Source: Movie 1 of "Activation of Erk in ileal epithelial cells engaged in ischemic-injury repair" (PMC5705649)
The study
The authors clip a mesenteric artery of mice for 50–60 min to cause a local ischemic injury in the ileum, then use two-photon microscopy in living, anaesthetised mice to follow the activity of the kinase Erk during repair.

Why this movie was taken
It is the first attempt to monitor Erk during repair, in an Eisuke mouse, which carries a FRET biosensor for Erk whose expression is not restricted to epithelial cells. The damaged area was imaged 48 h after surgery, with the intestine exteriorised and held by suction. Single panel. Colour is the FRET/CFP ratio in eight steps from blue (low, less Erk activity) to red (high, more Erk activity), with a stated lower and upper limit of 0.0 and 1.75; brightness follows the CFP signal. One frame every 3 min for about 1 h; the printed clock runs from 00:00 to 63:03, apparently min:s. No scale bar in the frames.

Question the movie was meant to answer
What does Erk activity look like in the cells of the damaged ileum over an hour, and can the cell types be told apart by their shape?

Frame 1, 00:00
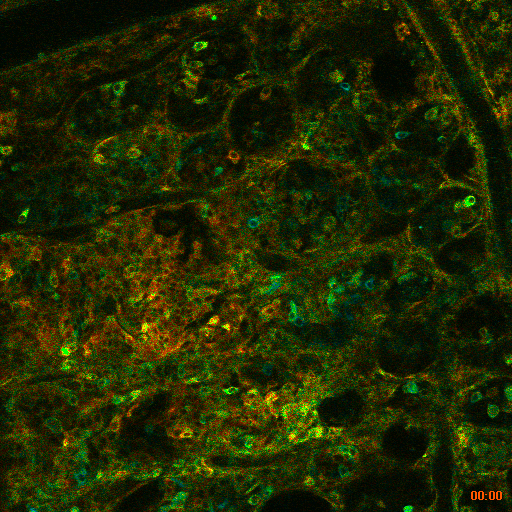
This is living mouse ileum two days after its blood supply was clamped and restored, when epithelium, stroma, vessels and infiltrating immune cells may all share the damaged area. Normally, crypt stem cells renew the epithelium, supported by the lamina propria. Growth factors and inflammatory signals act through Ras, Raf and MEK to activate Erk, which can promote proliferation, survival and migration. Phosphorylation by Erk folds the biosensor and raises its FRET/CFP ratio, so the hour should show whether activity is steady, pulsed or carried by moving cells.

The tissue is disorganised now. Thin rims enclose rounded, mostly dim compartments, probably damaged crypts; many are filled with faint, packed cells, and only scattered ones are bright. Dimness need not mean lost epithelium, because biosensor mice of this kind gradually silence the sensor in the intestinal epithelium with age (PMC6387119). Long dark channels with signal-bearing borders are probably vessels. Many cells appear as rings around dark centres, which suggests a largely cytoplasmic sensor that leaves the nuclei dark.

Erk activity is mixed: the crowded tissue between compartments contains broad high-ratio patches, while many isolated round or elongated cells, including some inside the compartments, have lower ratios. The crowded tissue is itself packed with small dark nuclei, so it could be an epithelial sheet, stroma or infiltrate. Brightness reflects CFP signal, not Erk activity. The round cells could be leukocytes or shed epithelium; shape alone does not decide, and one frame cannot show signalling dynamics.

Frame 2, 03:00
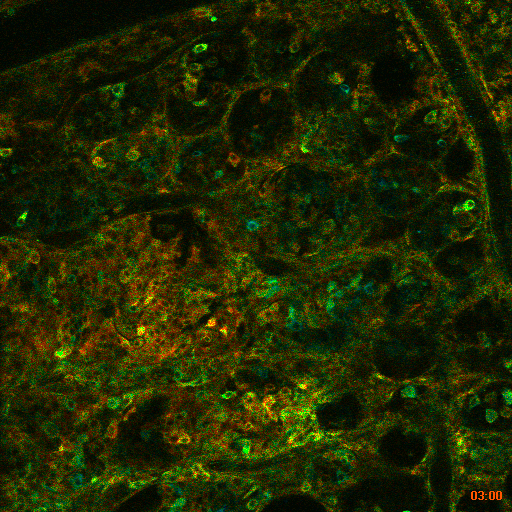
Erk activity holds its pattern over these three minutes: the crowded tissue keeps its high-ratio patch, including three compact bright cells, while the cluster of low-ratio cells beside it stays low. Neighbours sharing one injured environment therefore keep different activity levels, probably because they differ in cell type, receptors or the balance between MEK and the phosphatases that switch Erk off. In cultured epithelia, Erk pulses often last ten minutes or more, so this interval could miss one.

Most cells inside the rounded compartments also keep their places, so they are not being swept along by flow. A few low-ratio cells change outline, and one near the lower dark channel turns from a ring into a brighter, filled body. That could be crawling or shape change, but a slight focal shift would also hide its dark nucleus, so migration is not yet established.

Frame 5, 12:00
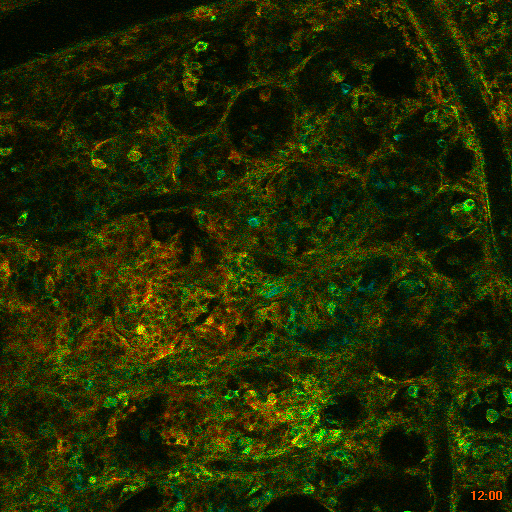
Some cells hold their place while others remodel within minutes, and both kinds occur at high and low Erk activity. In the crowded tissue, a compact high-ratio cell stays put for nine minutes, and the broad patch around it remains high, with no wave crossing it.

Among the lower-ratio cells, one in an upper compartment goes from a ring to a more pointed outline, and another keeps a drawn-out tip, while both stay low. A high-ratio cell at the margin of an upper compartment also changes: its ring fills in by nine minutes and becomes a pointed triangle by twelve, still high. Beside the small dark space lower in the tissue, rounded cells rearrange and more appear at its edge. A bright cluster left of the high-ratio patch spreads, then fades, by moving away or leaving the focal plane.

Actin-driven remodelling in leukocytes is possible, but low ratios argue against actively crawling neutrophils, which keep high Erk activity in endotoxin-inflamed mouse intestine (PMC6387119). The cell by the lower channel that had filled in is dimmer and more ring-like again, which favours a focal shift or reversible shape change over migration.

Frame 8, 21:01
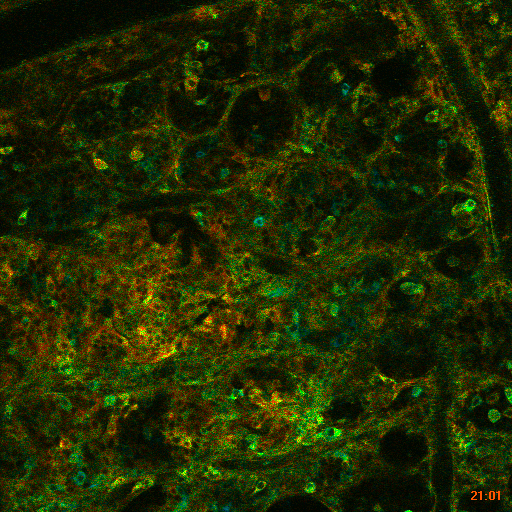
Erk activity stays regionally high for another nine minutes, although the lower part of the crowded patch has begun to ease slightly. The compact cells beside its dark cleft keep high ratios, while the low-ratio cells next to them stay low. No wave passes between neighbours. The small decline could be real or come from new cells entering the focal plane. One compact cell in the patch loses brightness but not its high ratio, so it has probably left focus rather than switched Erk off.

The pointed, low-ratio cells in the upper compartments become rounder again almost in place, and the cell near the lower channel fills in once more, smaller than before. The high-ratio triangular cell at the compartment margin fades instead. The bright cluster left of the patch, nearly gone at 12 min, is back as distinct rings. Such reversals suggest local protrusion and retraction, with movement in and out of focus, rather than sustained migration.

Beside the small dark space, several bright, rounded bodies give way to one prominent ring-like cell. Its neighbours probably moved or slipped out of the optical plane; nothing shows them dying.

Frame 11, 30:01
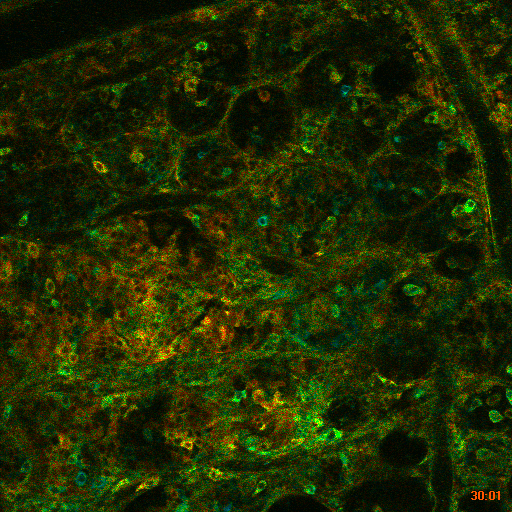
Erk activity is still divided along the same lines half an hour into the movie, which points to sustained signalling differences despite the slight easing low in the patch. The compact cells beside the dark cleft keep high ratios, while a low-ratio cell by a small dark hole lies next to high-ratio cells and neither changes class. If activity were set only by a shared diffusible signal, such close neighbours should converge, so cell-intrinsic differences probably contribute.

Among the low-ratio cells right of the patch, an upright, elongated profile fades as a thin oblique one brightens at its lower end. The two touch at 24 and 27 min, so they could be parts of one bent cell; a cell reorienting or two cells crossing the optical plane would look similar.

At the small dark space, bright rounded bodies crowd around the ring-like cell at about 27 min, then it is clear once more, so cells there probably come and go from view. The upper-left dark channel bordering the patch also looks longer and sharper, consistent with slight tissue or focal movement rather than vessel growth.

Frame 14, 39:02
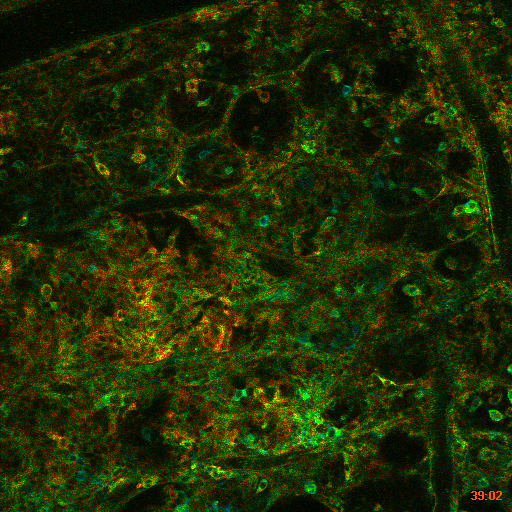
Erk activity remains high in the upper part of the patch and beside the cleft after almost 40 minutes, but it keeps easing in the lower part of the patch and more clearly in the crowded tissue beside the small dark space. A balance between upstream drive and phosphatases may therefore be local and shifting, or new cells may be entering the plane. The high-ratio cells beside the cleft now trace curved, elongated outlines, so what I called compact cells may be cross-sections of longer ones, perhaps lining a crypt or small vessel.

At the lower left edge of the patch, the knot of ring-like cells with mixed ratios blurs out within six minutes, while a dark, spindle-shaped gap sharpens nearby. The uppermost left channel is losing its dark lumen, and the lower vertical channel reaches further upward. Slow drift through the optical plane explains these changes better than cell death or vessel remodelling.

Clearer cell behaviour is small in scale. At the left of the patch, an oval cell rounds and shifts slightly toward a low-ratio neighbour that barely moves, then stops. Beside the lower vertical channel, a thin cell keeps tapered, branching ends, a shape compatible with a stromal cell, macrophage or dendritic cell. Neither changes its Erk level noticeably.

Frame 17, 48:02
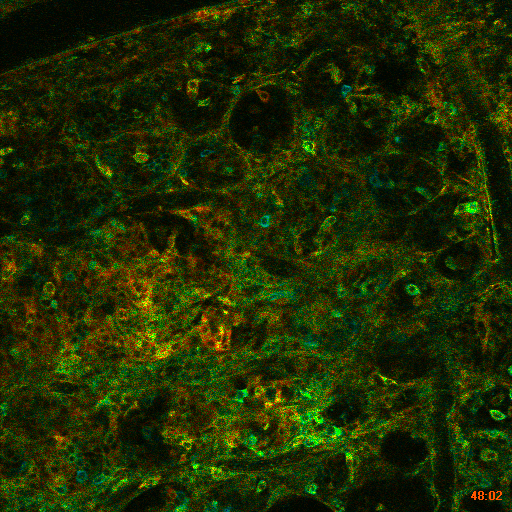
Erk activity goes on slipping toward intermediate ratios in the lower part of the crowded patch, a gradual easing under way since early in the movie, while the elongated cells beside the cleft stay high. ERK may be easing there as phosphatases outpace MEK. But much of the fine cell pattern in the patch no longer matches that at the start, so a new layer of cells drifting into focus would give the same reading.

At the upper-left channel beside the patch, two small high-ratio rings sit on its border at 45 min; at 48, two smaller high-ratio bodies lie at other positions along it. They could be leukocytes pausing in or crawling along a vessel. In endotoxin-inflamed mouse intestine, neutrophils raise Erk activity as they spread on the endothelium (PMC6387119). Three-minute sampling cannot link the bodies into one path. Just below, a high-ratio streak lengthens over successive frames, either a spreading cell or one entering the plane.

By the lower channel, the low-ratio cell that had filled in has shrunk and faded from view by about 45 min, without first changing its Erk class. Another to its right narrows into a spindle at a similar ratio, so its shape change is not accompanied by an obvious Erk switch.

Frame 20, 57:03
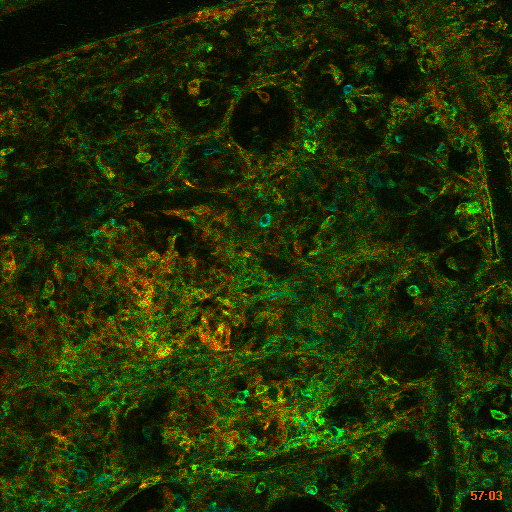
Erk activity keeps its regional contrast, with the elongated cells beside the cleft still high, but the easing in the lower part of the patch deepens rather than settling back, and the tissue beside the small dark space remains lower than at the start. A progressive local decline could mean that the MEK drive is weakening there, but a changed mix of cells in focus fits as well. Because some high-ratio and low-ratio cells keep their class, it does not look like a general shutdown, and no travelling wave is seen.

Small high-ratio bodies again appear on the upper-left channel, two apart at 54 min and an elongated pair at 57. Repeated visits of this kind fit leukocytes using the vessel better than one sighting did, though single cells cannot be followed between frames.

Other cells reshape without changing class. The low-ratio cell in the middle of the tissue fills out from an angular to a rounder ring, the bright cell in the small dark compartment above the lower channel also rounds up, and a low-ratio ring in an upper compartment flattens into a streak. All stay nearly in place, so cortical actin is probably remodelling, although slight focal drift could contribute.

Beside the small dark space, the ring-like cell, blurred at 54 min, is distinct again at 57, supporting movement in and out of view rather than replacement.

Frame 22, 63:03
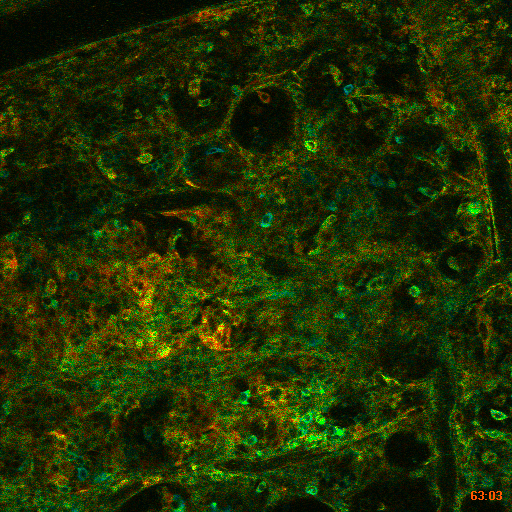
Erk activity ends the hour with its regional contrast intact but weaker: the elongated cells beside the cleft keep high ratios, though their outlines blur, nearby low-ratio cells stay low, and the lower part of the patch is at its lowest level yet. This favours lasting signalling differences between cells on top of a slow local decline or change of focal plane, though pulses shorter than three minutes would be missed.

Beside the small dark space, the ring-like cell becomes a compact, filled body without an evident Erk switch, by rounding up or shifting focus. A small ring-shaped cell appears in a dark gap right of the patch at 60 min and is gone by 63. A thin high-ratio streak also lies along the upper-left channel at 60 and has largely faded by 63. Both could be leukocytes in vessels, but neither sighting can show that.

The upright profile right of the patch has not returned, and only a short low-ratio body remains where the oblique one lay. Higher in the tissue, an elongated ring and a curved outline below it join into one strand with intermediate ratios, perhaps a long stromal or immune cell.

In an upper-left compartment, packed polygonal outlines stay sharp, strengthening the crypt reading. Even so, shape alone cannot securely separate epithelium, stroma and leukocytes; that needs cell-type-specific labelling.

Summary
After ischemia, growth factors and inflammatory signals can drive Erk through Ras, Raf and MEK while phosphatases oppose it. In this damaged ileum the balance differs between cells. From 00:00 a crowded patch holds high FRET/CFP ratios, while many isolated cells, inside compartments that are probably crypts and beside the patch, are low. Cells beside the dark cleft keep high ratios to 63:03, and one low-ratio cell in mid-tissue stays low as it alternates between ring, filled and angular outlines. No wave crosses the tissue, although pulses shorter than three minutes would be missed.

The pattern is not fixed. From about 12 min to the end, ratios ease gradually in the lower part of the patch and in the crowded tissue beside the small dark space, by about half of one of the eight display steps, while the cleft cells hardly change. Erk may be declining there, but slow tissue drift brings different cells into focus; by 48:02 the upper part of the large right-hand channel has lost its dark lumen. Cells reshape within minutes, and small high-ratio bodies come and go on the upper-left channel, but sustained migration, division and death are not established.

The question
The movie answers this partly. For activity, Erk is heterogeneous, with differences that last the hour: the high-ratio cells beside the cleft and the low-ratio mid-tissue cell show it at 00:00, 12:00, 30:01, 48:02 and 63:03. Ratios in the lower patch fall, but whether Erk falls within the same cells is uncertain because the focal plane changes.

For cell identity, shape is insufficient. Packed polygonal outlines at 48:02 and 63:03 suggest epithelium, and the elongated strand high in the tissue at 63:03 suggests stroma or an extended immune cell. Yet round cells could be leukocytes or shed epithelium, and one cell can look round or pointed at different times. An epithelium-restricted biosensor or lineage marker is needed.

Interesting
1. Individual cells keep their Erk class in shared surroundings. One high-ratio cell at the edge of a dark, round compartment persists from 00:00 to 63:03. This could reflect receptor or phosphatase differences. Intravital imaging of uninjured mouse intestine found both sustained, ErbB2-dependent and pulsed, EGFR-dependent ERK activity in epithelium (PMC5988836). Moderately sure; test with MEK or receptor inhibitors and later staining of the same cells.

2. Small high-ratio bodies appear repeatedly on the upper-left channel, most clearly from 45 to 60 min, in different positions each time. They may be neutrophils, which in endotoxin-inflamed mouse intestine raise Erk activity as they spread on the endothelium (PMC6387119). Low to moderate confidence; test with labelled neutrophils and vessels, imaged every few seconds.

3. The packed polygonal cells in the upper-left compartment have low to intermediate ratios, below the crowded patch outside. If both are epithelium, crypt remnants may be quieter than a sheet resealing the damage: with an epithelium-restricted sensor, resealing cells in this kind of injury showed higher ERK activity than adjoining normal cells, and an EGFR inhibitor lowered it (PMC6387119). Stroma or infiltrating cells could instead supply the strong signal here. Low to moderate confidence, since depth can bias ratios; test with an epithelium-restricted sensor, a non-phosphorylatable control and phospho-Erk staining with E-cadherin.

